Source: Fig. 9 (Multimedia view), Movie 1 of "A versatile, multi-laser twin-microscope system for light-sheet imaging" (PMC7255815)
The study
The authors build a light-sheet instrument in which two independently controlled microscopes share the same lasers, and try it on several kinds of sample: the zebrafish heart, fixed tumor organoids and the brain of behaving zebrafish larvae.

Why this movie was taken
It is the test on a fast-moving organ, the beating heart of a live, intact, agarose-embedded transgenic zebrafish larva, 5 days post-fertilization. GFP labels the endocardium (the text also says the vasculature is labeled; the exact line is not given). The single channel is shown in a false-color "fire" scale, so color is signal intensity, from dark (low) through purple, red and yellow to white (high), not different markers. One panel, one fixed optical plane: the light-sheet (one-photon, 488 nm) was parked in z. Magnification 11×, 5 ms exposure, 85 frames per second; the printed clock runs from 0.000 to 2.976 s. Scale bar 50 µm. No treatment is described.

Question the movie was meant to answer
How do the labeled parts of the heart move and change shape over time in one optical plane, and how well can the instrument record this?

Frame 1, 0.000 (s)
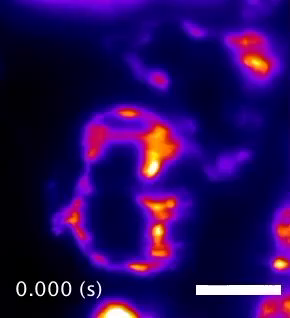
The heart of a 5-day zebrafish larva is a two-chambered pump: blood enters the thin-walled atrium, passes the atrioventricular valve into the ventricle, and leaves through the outflow tract. Pacemaker cells start each beat, conduction slows at the atrioventricular canal, and so the atrium empties before the ventricle contracts. GFP marks only the endocardium, the endothelial lining; the myocardium that generates force and the blood are unlabelled, so the lining reports wall motion passively. With the plane parked, the experiment asks how this lining moves through successive beats, though tissue may also slide in and out of the sheet.

The closed endocardial contour, roughly 65 by 100 µm around a dark lumen, is probably the ventricle. Beyond one end, faint patches of lining probably outline the atrium, so the atrioventricular opening should lie at that end. There the ventricular lining splits into two layers beside a thick, bright wedge, which could be valve tissue. The narrow lumen, the kinked outer lining and a partly distended atrium suggest a contracting ventricle, but a single frame cannot establish phase. The wall opposite the kink has a gap of about 10 µm below the wedge; it could be a recess between trabeculae or an outflow opening. Bright structures outside the chambers are probably vessels.

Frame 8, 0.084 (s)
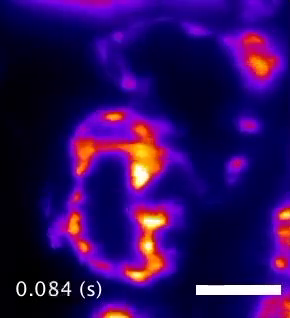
The ventricle is finishing its contraction while the atrium fills. The faint atrial patches move apart, one from beside the ventricle outward and others along the far side, and join into parts of a thin ring around a large dark lumen, which strengthens the guess of an atrium. Across its width the lumen grows from about 50 to at least 65 µm. Relaxed atrial muscle is probably being stretched by venous return, though wall sliding into the plane could contribute.

Meanwhile the ventricle shifts away from the expanding atrium and its lumen narrows by a few micrometres, then holds nearly constant. A filling atrium beside a ventricle that has stopped narrowing fits late ventricular systole. The two lining layers at the atrial end stay about 15 µm apart, so the space between them is not obviously changing. The images from 0.012 to 0.048 s are repeats of one another, so the sudden step before them does not show the heart's real speed.

The side gap stays open, which would be unexpected for an atrioventricular valve in systole; a trabecular recess or the outflow remains possible.

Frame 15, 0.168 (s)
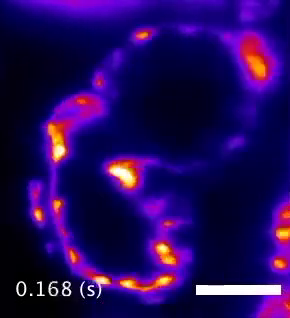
The ventricle now relaxes and begins to fill. Little moves at first, but by 0.120 s its double-layered lining parts from the bright wedge of endocardium, and by 0.168 s a channel roughly 20-30 µm wide joins the atrial and ventricular lumens. This must be the atrioventricular orifice, and the wedge is probably a leaflet or cushion swinging into the opening. The ventricular lumen stays near 30 µm wide until about 0.144 s, after the channel has appeared, then widens to 45 µm or more by 0.168 s. Its outer lining thins into a beaded line, as if endocardial cells were being stretched, and a second faint layer stands out beyond it.

The atrium is still wide at 0.168 s, but its floor has already withdrawn from the ventricle by nearly 10 µm or more. Wall recoil and the start of atrial contraction therefore overlap as possible drives for the entering blood; flow itself is unlabelled.

The side gap narrows and is bridged by faint lining. It still looks open when the atrioventricular channel first appears, an awkward order for an outflow valve, so a trabecular recess or out-of-plane motion is more likely.

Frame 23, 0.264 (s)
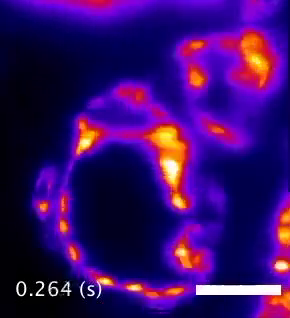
The atrium contracts and fills the ventricle. Across its width the atrium falls from about 84 µm at 0.168 s to 67 at 0.180, 36 at 0.204 and 26 at 0.228 s, as the walls draw toward the bright patch of endocardium on the far side. The atrial lining brightens as it shortens, probably because its cells crowd together, not because they make more GFP. The ventricle widens over nearly the same moments, to about 56 µm at 0.180 s and 62 µm by 0.204 s, and its outer lining stays thin, so relaxed ventricular muscle is being stretched. The chambers change so nearly together that atrial emptying probably drives most of this filling, with recoil adding to its start.

Endocardium spans the atrioventricular channel from 0.204 s, then thickens and joins the wedge by 0.264 s. This could be leaflets meeting, but it begins while the atrium is still shrinking, so the orifice may have slid out of plane. By 0.264 s the atrial floor moves outward again and the ventricle starts to narrow, so atrial relaxation and ventricular contraction begin together.

The side gap reopens during filling, with faint lining bulging behind it, which favours a trabecular recess over an outflow opening.

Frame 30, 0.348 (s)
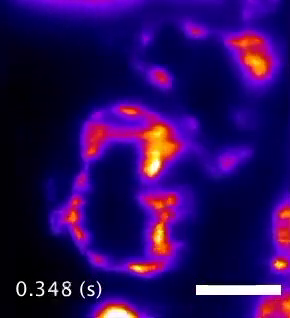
The ventricle is now in systole while the atrium relaxes and refills. The ventricular lumen narrows steadily, by roughly 3 µm every 12 ms, losing about 20 µm of width between 0.264 and 0.348 s, while its length shrinks less. The outer lining kinks and its beads draw together, probably because contracting myocardium crowds the endocardial cells. The atrial lining does the reverse, spreading into a wide, dim, patchy ring, which fits refilling. The endocardial bridge across the atrioventricular opening persists, consistent with a closed valve, though sliding out of plane remains possible.

The double-layered end thins from roughly 24 to 14 µm. A blood-filled space being squeezed would do this; it could be a trabecular recess, or the sinus behind a valve leaflet, since in other larvae a gap separates the leaflet from the canal wall (PMC8794269).

The side opening is not one fixed gap. The bead at the wedge's tip separates and fades by 0.288 s, then a patch of lining appears and joins the far wall. The old gap closes as a new one, 6-8 µm wide, forms beside the wedge. Folding trabeculae could do this, but an outflow opening cannot be excluded.

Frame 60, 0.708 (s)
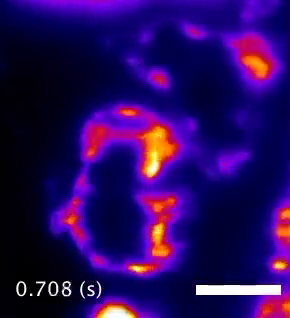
The heart completes one full beat and returns to almost the same mid-systolic state: the ventricular lumen is again a little over 30 µm wide, the outer lining is kinked at the same place, and the atrium is partly refilled. The cycle therefore lasts close to 0.356 s, nearly 170 beats per minute, probably set by a steady pacemaker.

In between, the ventricle narrows by a further 8-10 µm to its minimum near 0.408 s while the atrium expands, so 0.348 s was not yet the end of systole. Its width then hardly changes until about 0.49 s, although the atrioventricular channel has appeared by 0.480 s. The channel is wide by 0.528 s, and by 0.588 s the atrium has emptied and the ventricle is just over 60 µm across. The atrial lining is already spreading by 0.648 s as the ventricle narrows, so the chambers stay out of phase, as expected from atrioventricular delay.

The wedge swings and the side opening reshapes much as before. These movements thus belong to each beat, whether by folding or by sliding through the plane. Faint lining bulging behind the opening during filling again favours a recess.

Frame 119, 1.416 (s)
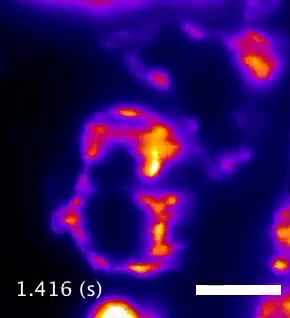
The heart has gone through two more beats and come back to nearly the same mid-systolic state, with the ventricular lumen still a little over 30 µm wide, the outer lining kinked and the atrium partly refilled. The mean cycle is therefore about 0.354 s, close to 170 beats per minute. That fits a regular pacemaker and a heart tolerating the imaging over this short time. The order also holds: the atrium is large at 1.200 s and smallest near 1.284-1.308 s, while the ventricle narrows afterwards, from about 1.32 s.

The second faint beaded layer outside the ventricular lining stands about 10 µm away in filling, and both collapse into the kink in systole. Probably the inner beads cover trabeculae and the outer layer lines recesses that blood opens and contraction squeezes, supporting the recess reading of the side opening.

A small spot appears in the ventricular lumen at 1.248 s, moves about 14 µm away from the atrioventricular opening within 24 ms, dims, and lingers faintly near the far end until 1.320 s. Earlier beats show no such spot at this stage. A wall or trabecular tip sliding through the plane should return with every beat, so a fluorescent circulating cell carried by the filling blood is more likely.

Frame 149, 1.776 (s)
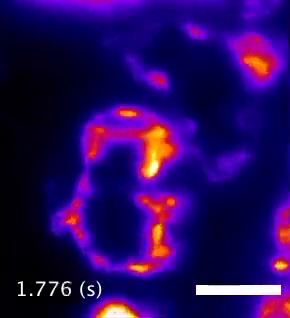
The heart completes one more beat and returns to almost the same mid-systolic state: the ventricular lumen is about 31 µm wide again, the outer lining is kinked at the same site and the atrium is partly refilled. The dimmer, more spread patch of atrial lining and slightly advanced wedge place the heart a few milliseconds later in its cycle, so the 0.36 s interval still fits a period near 0.354 s. There is no sign of drift or arrhythmia.

The beat adds detail to the space at the atrial end. The gap between the double layers is filled by lining signal at 1.536 s, when the lumen is still narrow and the atrium full, then forms a roomy pocket by 1.656 s. Blood is probably squeezed out and readmitted in filling, whether the pocket is a trabecular recess or the sinus behind a leaflet. On the outer side, the kink has already straightened at 1.536 s and a faint second layer stands apart, although the lumen is still only about 30 µm wide. The opposite wall moves the same way, so the full atrium may be pushing the atrial half of the ventricle aside; earlier relaxation of the outer wall or tissue sliding through the plane is also possible.

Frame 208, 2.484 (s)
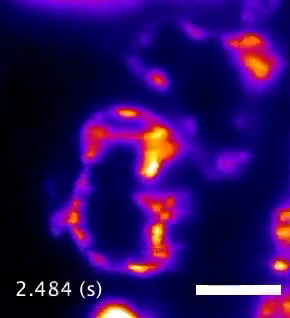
The heart completes two more beats and returns to the same mid-systolic state, with the ventricular lumen about 32 µm wide, the outer lining kinked at the same site and the atrium partly refilled. The match with 1.776 s is within a few milliseconds, so these two beats also average 0.354 s, near 170 per minute. The lining stays about as bright, without drift or arrhythmia, so the plane and the pacing are stable.

The repeat shows how filling is shared. The atrioventricular channel is open by 2.268 s with the atrium full and the ventricle still narrow. The ventricle then widens from roughly 33 to 54 µm by 2.304 s, but over the same 36 ms the atrium also shrinks, from about 87 to 70 µm in width and more along its other axis. The ventricle reaches about 60 µm at 2.316 s and the atrium is smallest by 2.352 s. The ventricle leads only slightly, so atrial contraction probably drives most of the filling once relaxation has opened the way, though one plane cannot give volumes. The ventricle then narrows more gradually than it widened, as expected if muscle ejects blood against arterial resistance.

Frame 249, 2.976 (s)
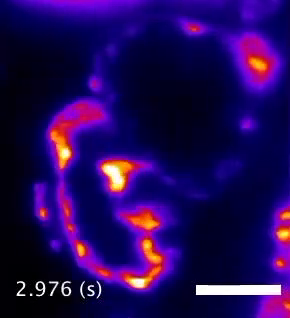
The heart runs through one more full beat, then part of the next, ending as the ventricle begins to refill. The near-identical state at 2.628 and 2.976 s gives a 0.348 s cycle, in line with earlier beats, so pacing held throughout the movie.

The ventricle is narrowest, a little over 25 µm, near 2.89-2.90 s, while the atrium keeps stretching. By 2.976 s the double-layered end and the wedge have parted, opening an atrioventricular channel roughly 27 µm wide between them, although the ventricular lumen is still narrow. The channel therefore appears before most of the widening, as expected if relaxing muscle drops the pressure first; rotation through the plane could contribute. The full atrium, nearly 90 µm across, has probably helped push the wedge inward. In the beat before, the ventricle then reached just over 60 µm within 48 ms, while the atrium collapsed alongside.

The outer lining loses its kink and a separate outer patch reappears while the atrial-end layers have not yet parted from the wedge. The lumen stays near 30 µm wide meanwhile, so the outer wall may be carried along as the atrium displaces the ventricle; earlier local relaxation remains possible but is not shown.

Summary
The larval heart works as two chambers in series, driven out of phase so that the atrium loads the ventricle before each ejection. GFP marks only endocardium, so the lining passively reports pulling by unlabelled muscle and pushing by blood. At 0.000 s the ventricle is in mid-systole with a kinked outer lining while the atrium refills. The ventricle then relaxes; an atrioventricular channel appears by 0.120 s beside a bright wedge, probably a leaflet or cushion, and is wide by 0.168 s. Between 0.156 and 0.228 s the ventricle widens to just over 60 µm while the atrium collapses from about 85 to 26 µm in width. Ejection follows: the lumen is about 35 µm wide at 0.348 s and a little over 25 µm near 0.408 s. Just over eight cycles pass before 2.976 s, when the channel is opening again. The intervals are nearly equal, averaging 0.354 s, or about 170 beats per minute. In every beat the ventricle widens abruptly, within about 70 ms, and narrows gradually, over about 170 ms. Regular pacemaking and atrioventricular delay probably explain this order.

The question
The movie answers partly. It clearly shows the two chambers alternating, the ventricular lining kinking and stretching, and the wedge swinging each beat (0.168, 0.264, 0.348 s). Near-identical states at 0.348, 0.708, 1.776 and 2.484 s, with the kymograph, show that the recording follows beats reproducibly without obvious drift or dimming. At about 12 ms per frame, a cycle gets roughly 30 samples, although the images from 0.012 to 0.048 s are repeats, which makes the opening step look too fast. Fast valve motion is less certain: parting layers can jump between frames. One plane cannot separate wall motion from tissue sliding through the sheet, nor give volumes, flow or a certain outflow tract.

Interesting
1. The atrioventricular channel appears roughly 30 ms before the ventricle widens much (0.120 to 0.156 s, and in later beats). Widening and atrial collapse then run almost together: averaged over eight beats, the ventricle reaches half its widening about 7-20 ms before the atrium reaches half its shrinkage, depending on the atrial axis. Relaxation may thus open the way and start filling, but atrial contraction probably supplies most of it, as reported for zebrafish larvae (PMC8771564). Confidence is moderate, because single-plane widths are not volumes. Test with labelled red cells and calcium imaging of both chambers.

2. The outer ventricular lining unkinks while the lumen stays near 30 µm wide and the atrioventricular channel is still closed or just opening (1.536 s and shortly before 2.976 s). Both ventricular walls shift the same way near the atrial end, so the filling atrium may be pushing the ventricle aside; staggered regional relaxation is a weaker alternative, and rotation could mimic either. Confidence is low. Test with gated 3D imaging and myocardial voltage or calcium reporters.

3. A second lining layer separates from the inner ventricular lining during filling and merges with it in systole, in every beat examined. Blood may enter and leave intertrabecular recesses; simulations of trabeculated larval ventricles predict oscillating shear in such grooves (PMC5679653). The pocket at the atrial end could instead be the sinus behind a valve leaflet (PMC8794269). Confidence is moderate. Test with a myocardial co-label, a blood tracer and *erbb2* mutants, which lack trabeculae (PMC5477525).

4. A small spot crosses the ventricular lumen in only one beat (1.248-1.320 s). Because wall tissue would return every beat, it is probably a fluorescent circulating cell. Confidence is moderate. Test with a longer recording and a blood-cell marker.

